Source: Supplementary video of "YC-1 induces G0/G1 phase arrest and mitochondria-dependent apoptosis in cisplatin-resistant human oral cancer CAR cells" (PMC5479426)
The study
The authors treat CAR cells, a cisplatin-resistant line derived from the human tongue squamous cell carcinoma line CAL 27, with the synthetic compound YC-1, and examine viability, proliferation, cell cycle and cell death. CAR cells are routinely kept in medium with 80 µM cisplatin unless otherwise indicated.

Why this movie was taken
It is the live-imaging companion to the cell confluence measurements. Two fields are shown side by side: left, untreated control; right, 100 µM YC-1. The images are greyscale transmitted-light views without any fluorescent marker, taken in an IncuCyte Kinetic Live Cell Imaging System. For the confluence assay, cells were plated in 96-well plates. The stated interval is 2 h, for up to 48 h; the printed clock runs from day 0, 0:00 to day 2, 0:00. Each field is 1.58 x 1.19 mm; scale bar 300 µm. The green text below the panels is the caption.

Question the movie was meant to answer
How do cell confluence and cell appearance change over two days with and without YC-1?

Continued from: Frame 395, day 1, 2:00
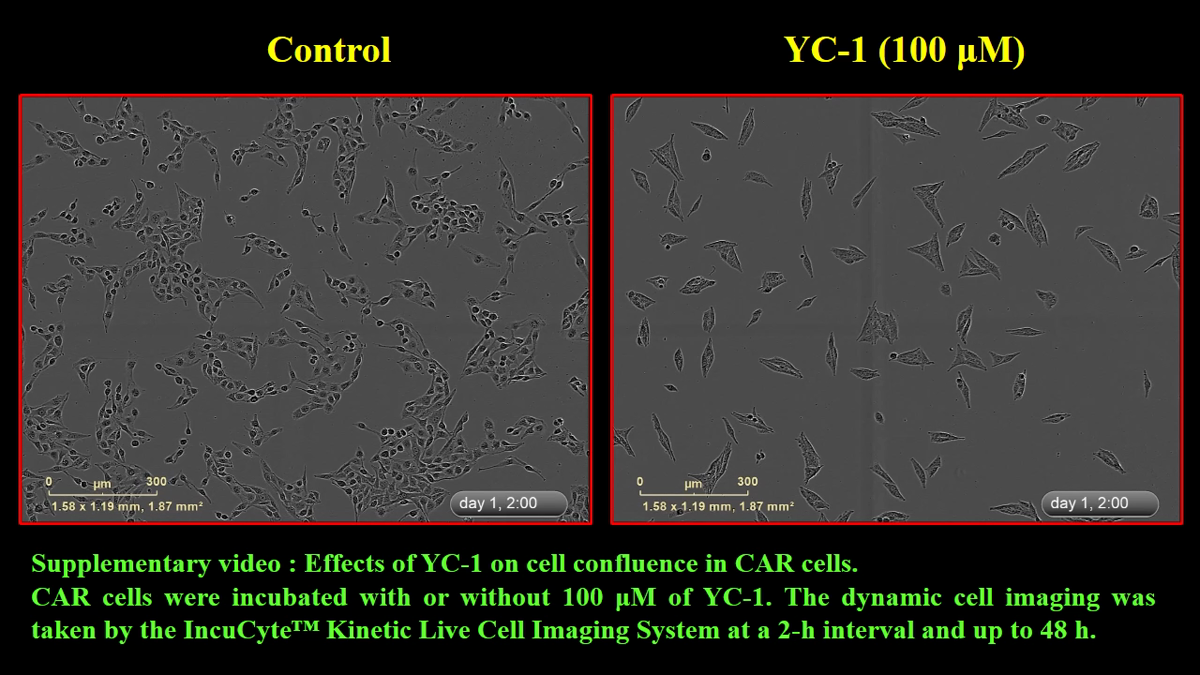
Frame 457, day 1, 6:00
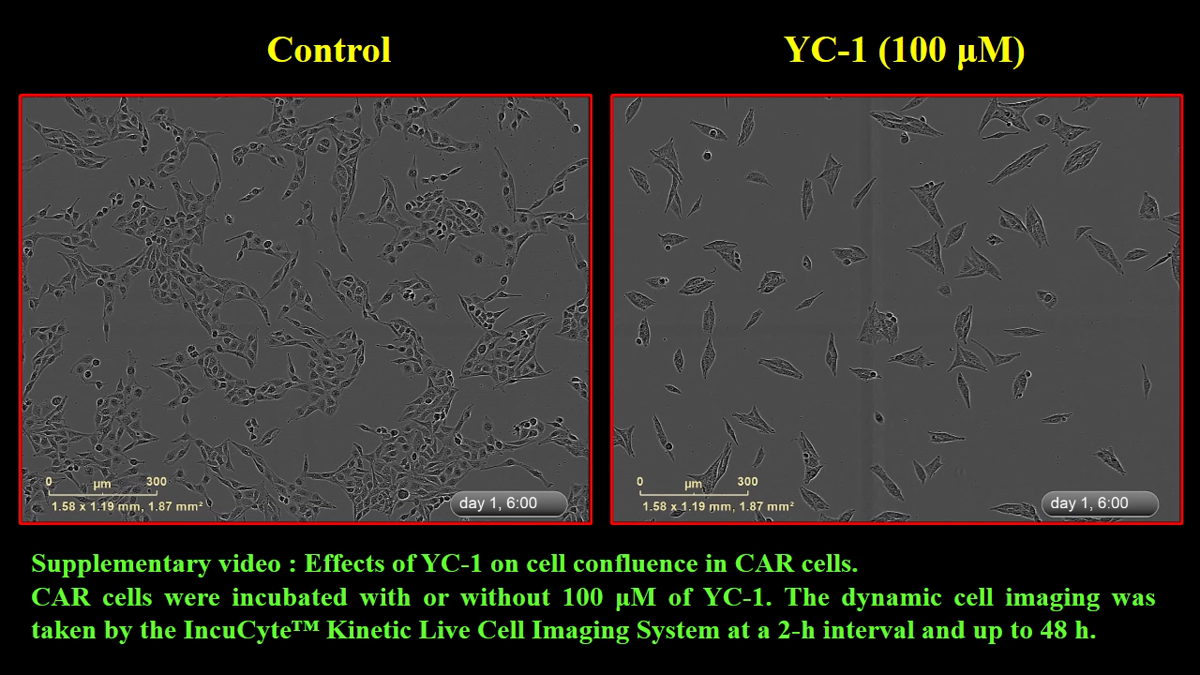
Control cells are turning recent divisions into covered surface: daughters flatten and rejoin their neighbours. The small round groups inside the central arc have spread into a polygonal sheet that fills its right side, and the row of four beside the dense lower island is becoming less distinct as its cells flatten. The isolated, lumpy cell was a bright sphere at 4:00 but is irregular and extended by 6:00, favouring mitosis or recovery over death. New bright, rounded cells, including a lumpy cluster in one island, suggest continued division, although blebbing could look similar. Neighbouring islands have also linked through elongated cells, probably by migration and cadherin contacts.

YC-1-treated groups remain sparse and tapered, but single cells within them round and respread. The pairs seen at 2:00 had flattened by 4:00. In a group left of centre, one rounded cell at 4:00 is a stacked pair by 6:00, the best sign yet of division under the compound. In the large central group, a big sphere and a small pair appear at 4:00; by 6:00 the sphere has flattened and a bright pair sits on one side. An isolated spindle has instead drawn into a small oval without splitting. Division therefore continues at a low rate, and local retraction or early blebbing could account for the rest.

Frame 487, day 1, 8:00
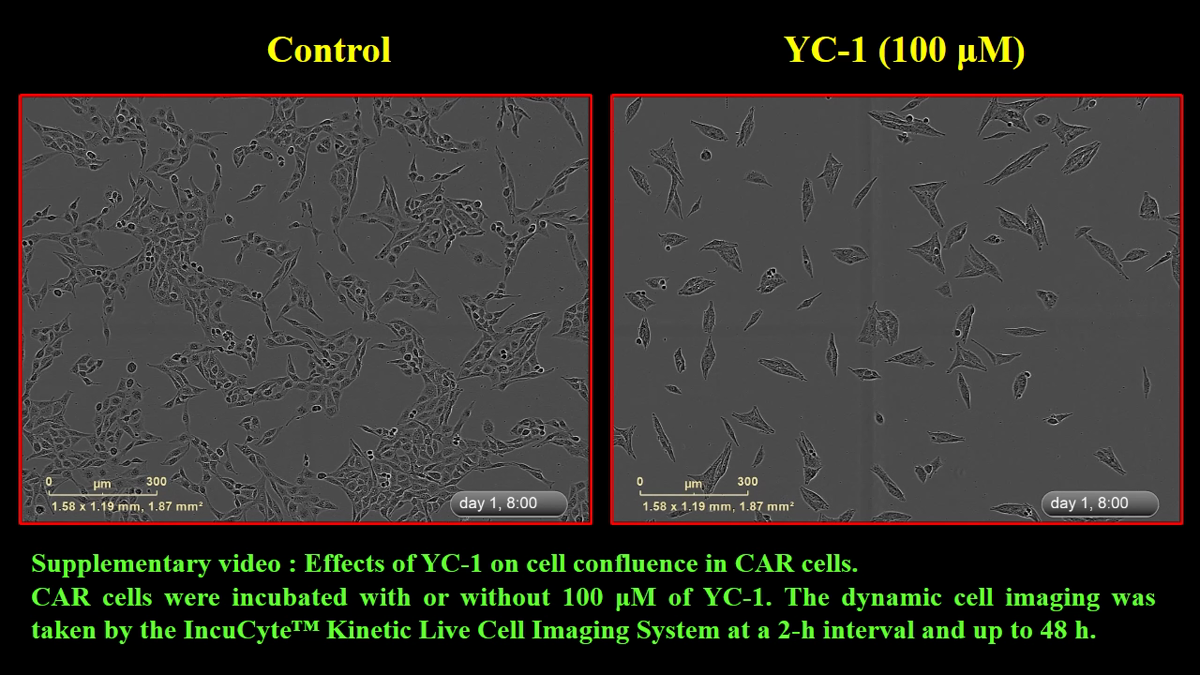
Control cells are passing through mitosis in waves, with some daughters respreading while other cells round up. The lumpy cluster in one central island has flattened into pointed, attached cells, and the bright sphere on the nearby chain has given way to ordinary neighbours. Both outcomes favour division over lethal blebbing. The large round cell in the dense lower island is gone, with small bright bodies near its place, probably its daughters. Several cells of a triangular island beside the central arc have meanwhile become clusters of small round bodies, and a tailed cell to its left is now a large sphere, probably entering mitosis. The gaps between islands keep narrowing.

YC-1-treated groups remain sparse, tapered and in place, and none has detached. The bright pair on the central group and the stacked pair left of centre have both flattened back into their groups, as respreading daughters would, which weakens the case for damage there. The isolated spindle that drew into an oval has stretched out again as one cell, so rounding does not always end in division; partial loss of adhesion can also round a cell outside mitosis (PMC10165398). Cells on several other groups have newly rounded. Low confluence therefore reflects slow increase more than loss.

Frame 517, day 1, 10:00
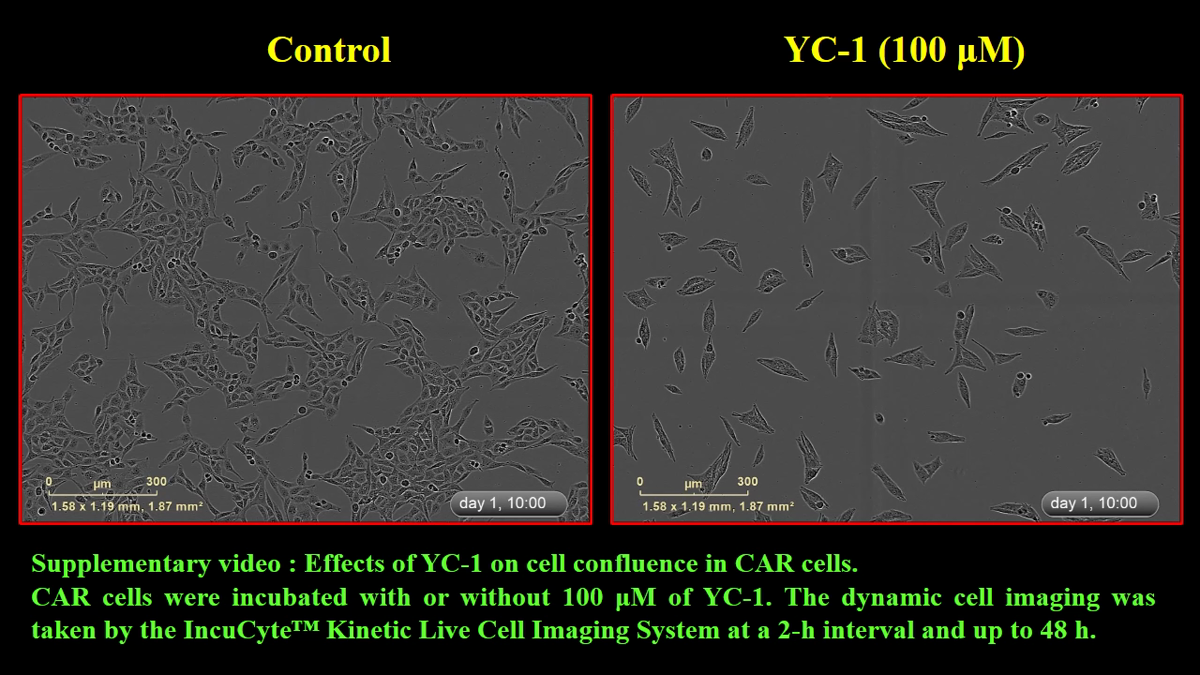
Control cells are completing another round of division and packing into continuous sheets. The small bright bodies in the dense lower island have given way to flat, closely fitted cells, supporting the earlier reading that they were daughters, and bright pairs in the island above it have also flattened. A new sphere at that island's edge and several within the lower sheet are probably entering mitosis. The bridge between these two islands is now more crowded and cohesive, as expected when division and cadherin-mediated contact act together.

YC-1-treated groups remain sparse, but more of their cells are rounding. A group near the right edge carries bright spheres, a neighbouring group has partly rounded, and an oval group right of centre, which formed from a clump of several cells, shows bright spheres at its upper end. A group just left of centre holds one unusually large sphere. Several cells of a tight group rounding for mitosis would look like this; blebbing is the alternative. A lobed group left of centre has flattened again, as has a spindle at lower right except for a small sphere at its tip, so rounding alone does not mean death. Slow division, with possible local damage, fits alongside restrained proliferation.

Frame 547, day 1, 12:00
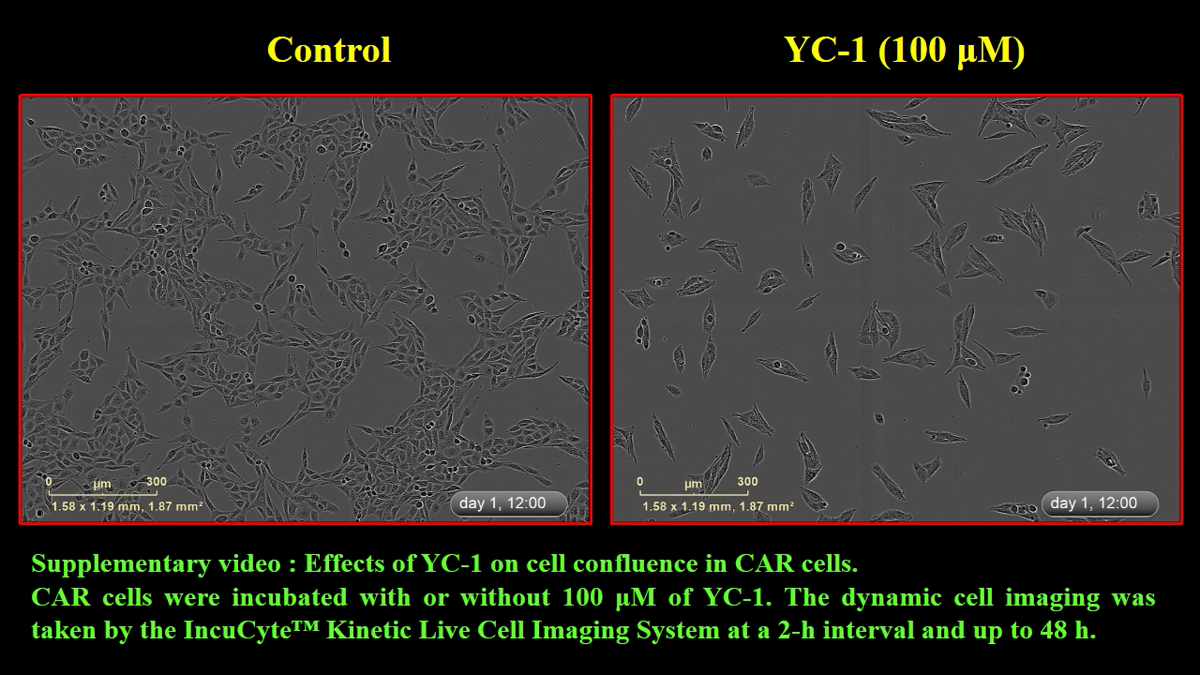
Control cells keep turning mitotic rounding into new sheet area. The sphere at the edge of the right-hand island is gone, with flat, fitted neighbours in its place, and the sphere on a tail in the lower centre has flattened, so both probably divided or respread. An isolated spindle between islands is now two small adjoining bodies, most likely fresh daughters, while new round cells appear at the triangular island's edge and in the left sheet.

YC-1-treated cells show their most dramatic rounding so far. The oval group right of centre has come apart into about five bright spheres of unequal size over a faint remnant of flat cell. Because it formed from a clump of several cells, these are probably whole cells rounding together, in mitosis or through loss of adhesion; apoptotic fragmentation is possible but cannot be told from one time point. A group near the left edge has also rounded, and the large sphere left of centre persists at its group's edge, so rounding there already lasts longer than in most control cells. Yet the group near the right edge has largely flattened again, and most groups stay tapered and attached. Restrained proliferation remains the main reading, with local damage possible.

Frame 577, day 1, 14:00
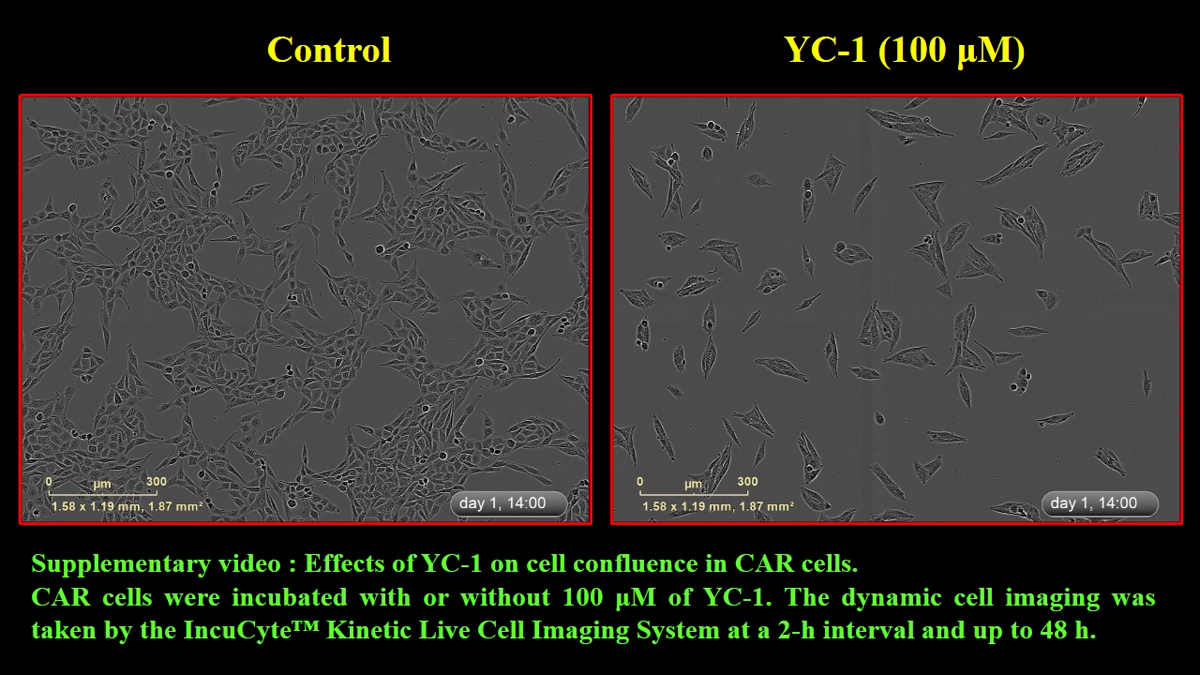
Control cells are finishing a mitotic wave and closing up their sheets. In the dense lower island, many of the small bright bodies have flattened into fitted, polygonal neighbours, and a rounded pair on a central island has done the same, as expected of daughters rebuilding integrin and cadherin contacts. Most of the bright cluster beside the triangular island has also flattened, while a large sphere now sits at that island's tip, probably entering mitosis. Rounding and respreading therefore continue side by side.

YC-1-treated cells show more local rounding without much population growth. The oval group that had come apart into spheres is re-forming: its centre has spread again, one cell at its upper end lies flat and dark, and only two bright spheres remain, with a small one below. Respreading weakens the case for apoptosis. In the upper-left group, the single sphere of 12:00 is now two, most likely a division. The large sphere left of centre is still round after four hours, which suggests slow or stalled mitosis, or weak attachment. The group with a large round inclusion further left has flattened. Most groups stay attached and tapered, so restrained proliferation still explains the low coverage better than widespread death.

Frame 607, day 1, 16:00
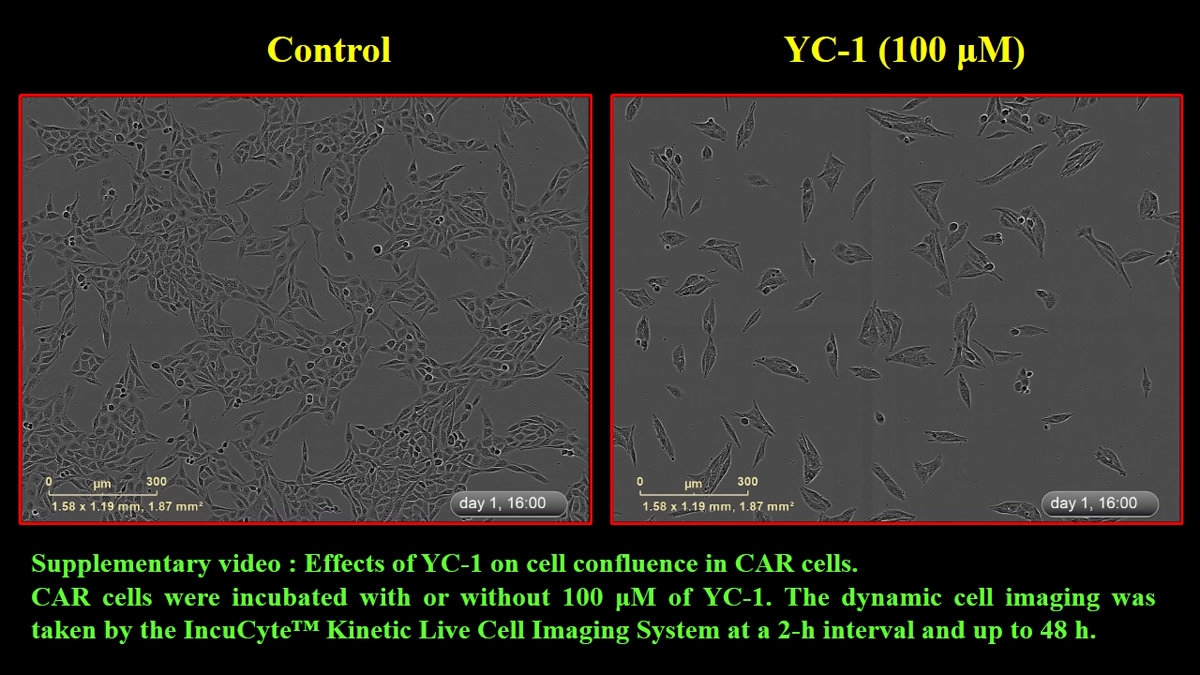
Control cells are cycling out of step, so mitosis continues while earlier daughters join the sheets. The bright pair beside the central islands and a sphere at the dense lower island's upper edge no longer stand out among flat neighbours, as expected if cells divided and respread. Meanwhile several cells within the central sheet have newly rounded, and one has become a tight doublet, probably a division in progress. The sphere at the triangular island's tip is still round after two hours, so prolonged mitosis or weak attachment is now possible there.

YC-1-treated cells divide a little but do not build up a population. The upper-left group, which held a pair two hours ago, now shows three rounded or oval cells. The oval group right of centre keeps spreading, with a large cell at its lower left flattening and two or three small spheres still attached, so it is recovering more than fragmenting. The large sphere left of centre has finally flattened without a visible pair beside it, compatible with a failed division or simple reattachment. New spheres sit at the edges of groups right of centre. Much of the rounding is therefore reversible, and slow, sometimes unproductive rounding accompanies restrained proliferation without mass detachment.

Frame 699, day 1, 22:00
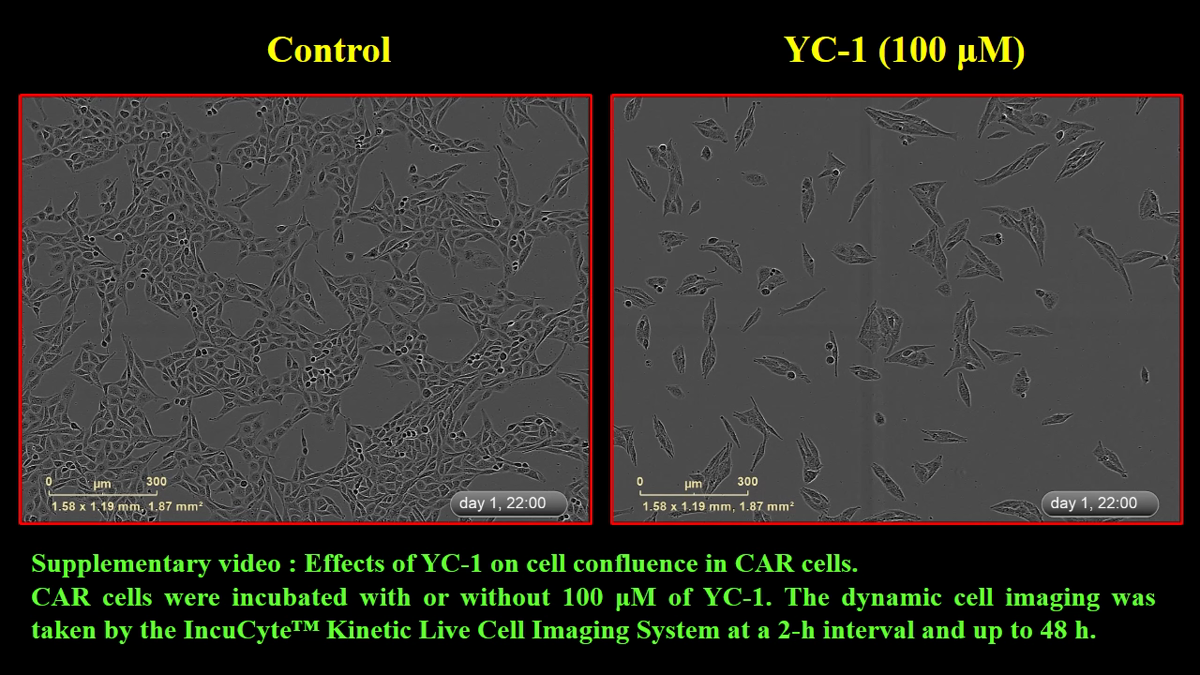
Control cells are entering another mitotic wave within increasingly crowded sheets. The tight doublet in the central sheet flattened by 18:00, supporting division, and the sphere at the triangular island's tip did not stay round, so persistent mitotic arrest or failed attachment there is unlikely. From 20:00 to 22:00, clusters of new round cells appear in the central sheet and dense lower island, probably mitotic cells and fresh daughters; crowding could also slow respreading.

YC-1-treated groups widen slightly but do not multiply into sheets. The group that had come apart into spheres is one broad, flat body again, with only small spheres on it. Sequences fitting division continue: right of centre a single sphere became a pair at 18:00 and was flat by 20:00, and a pair in the upper-left group also flattened. Others fit less well. A spindle near the right edge rounded at 18:00, narrowed at 20:00, then flattened again as one short cell, and a rounded cell on a central group has stayed compact since 18:00. Two spheres now beside a spindle left of centre could be daughters or two cells rounding in turn. Slow and sometimes unproductive rounding is the best explanation for low coverage.

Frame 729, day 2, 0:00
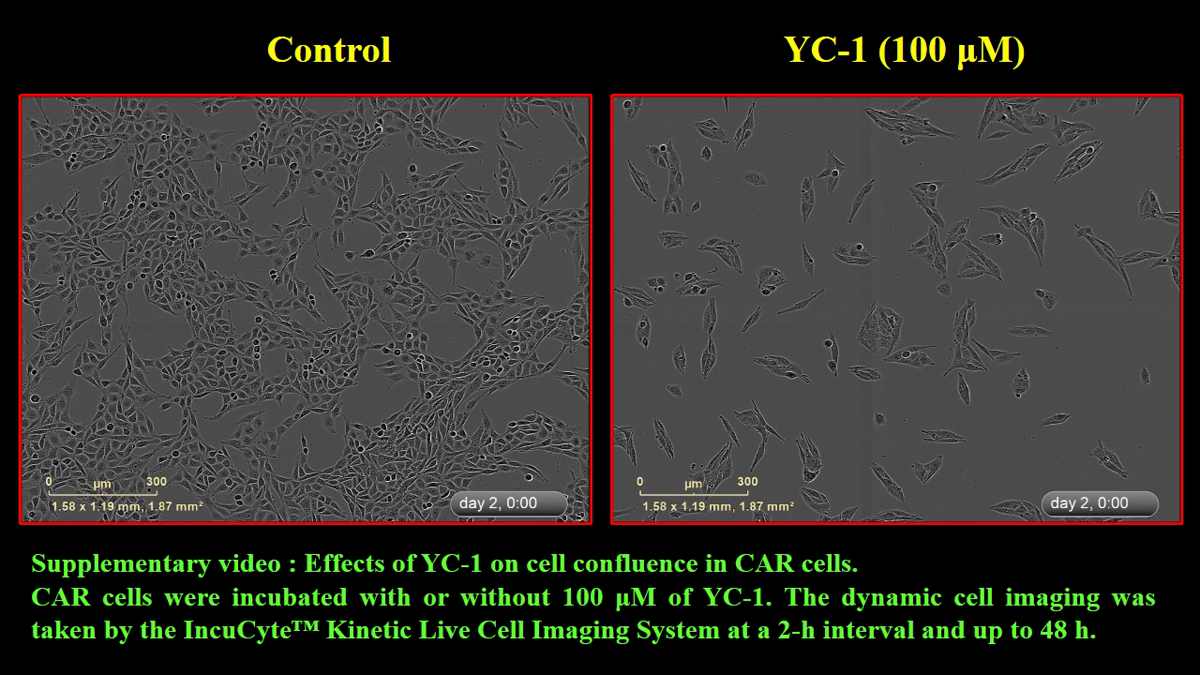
Control cells are still in the middle of a mitotic wave while earlier daughters turn into sheet. The tight cluster of bright round cells in the central sheet has partly flattened into fitted, angular neighbours within two hours, and the dense lower island has lost many of its bright groups. New spheres and doublets have appeared across other sheets, especially in the left half, and one sphere sits near the lower island's tapered tip, so across the field round cells are at least as common as two hours ago. Local flattening favours division over crowding that blocks respreading.

YC-1-treated cells end sparse but mostly attached, in tapered groups. Of the two spheres left of centre, one remains round while the other appears to have lengthened, compatible with either a daughter or a retracted cell respreading. A rounded cell on a central group has now stayed compact for six hours, as in prolonged mitosis or a dying cell. New bright bodies on a group right of centre could be attempted mitosis or blebbing.

Across two days, low confluence under YC-1 fits delayed spreading followed by slow, tightly clustered proliferation, with limited cell loss. A cell-cycle delay is plausible, but these images cannot identify its stage or exclude apoptosis among attached cells.

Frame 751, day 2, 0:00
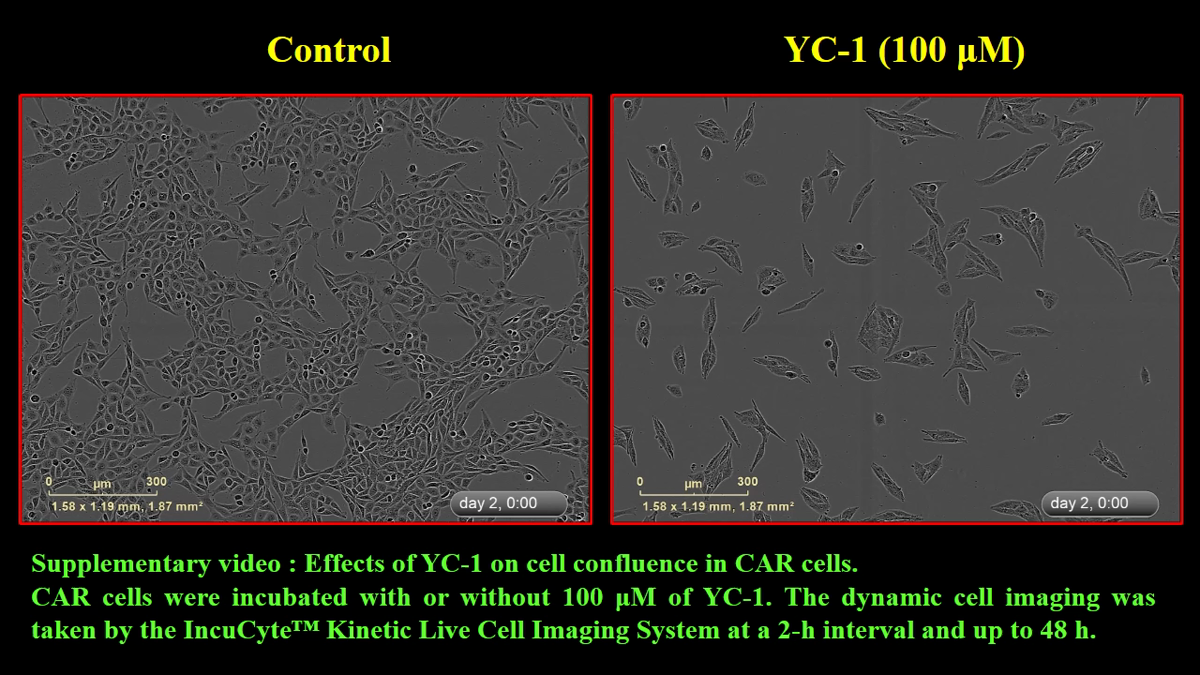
Neither population changed visibly. The printed clock stays at day 2, 0:00 and the same cells keep the same outlines, including the control's round cells and doublets, so this is the final time point held on screen. It says nothing about cells becoming quiescent or about mitosis stalling.

The endpoint shows control CAR cells in a connected but still incomplete sheet, with open gaps and scattered rounded cells and pairs, so growth had probably not yet been stopped by lack of space. YC-1-treated cells remain sparse, and most are tapered and attached, which fits restrained proliferation with limited loss better than mass detachment. The treated field's initial clumping, uncertain starting number and the single field per condition still limit how much of the gap can be assigned to the compound. DNA-content and caspase measurements would be needed to separate cell-cycle arrest from death among attached cells.

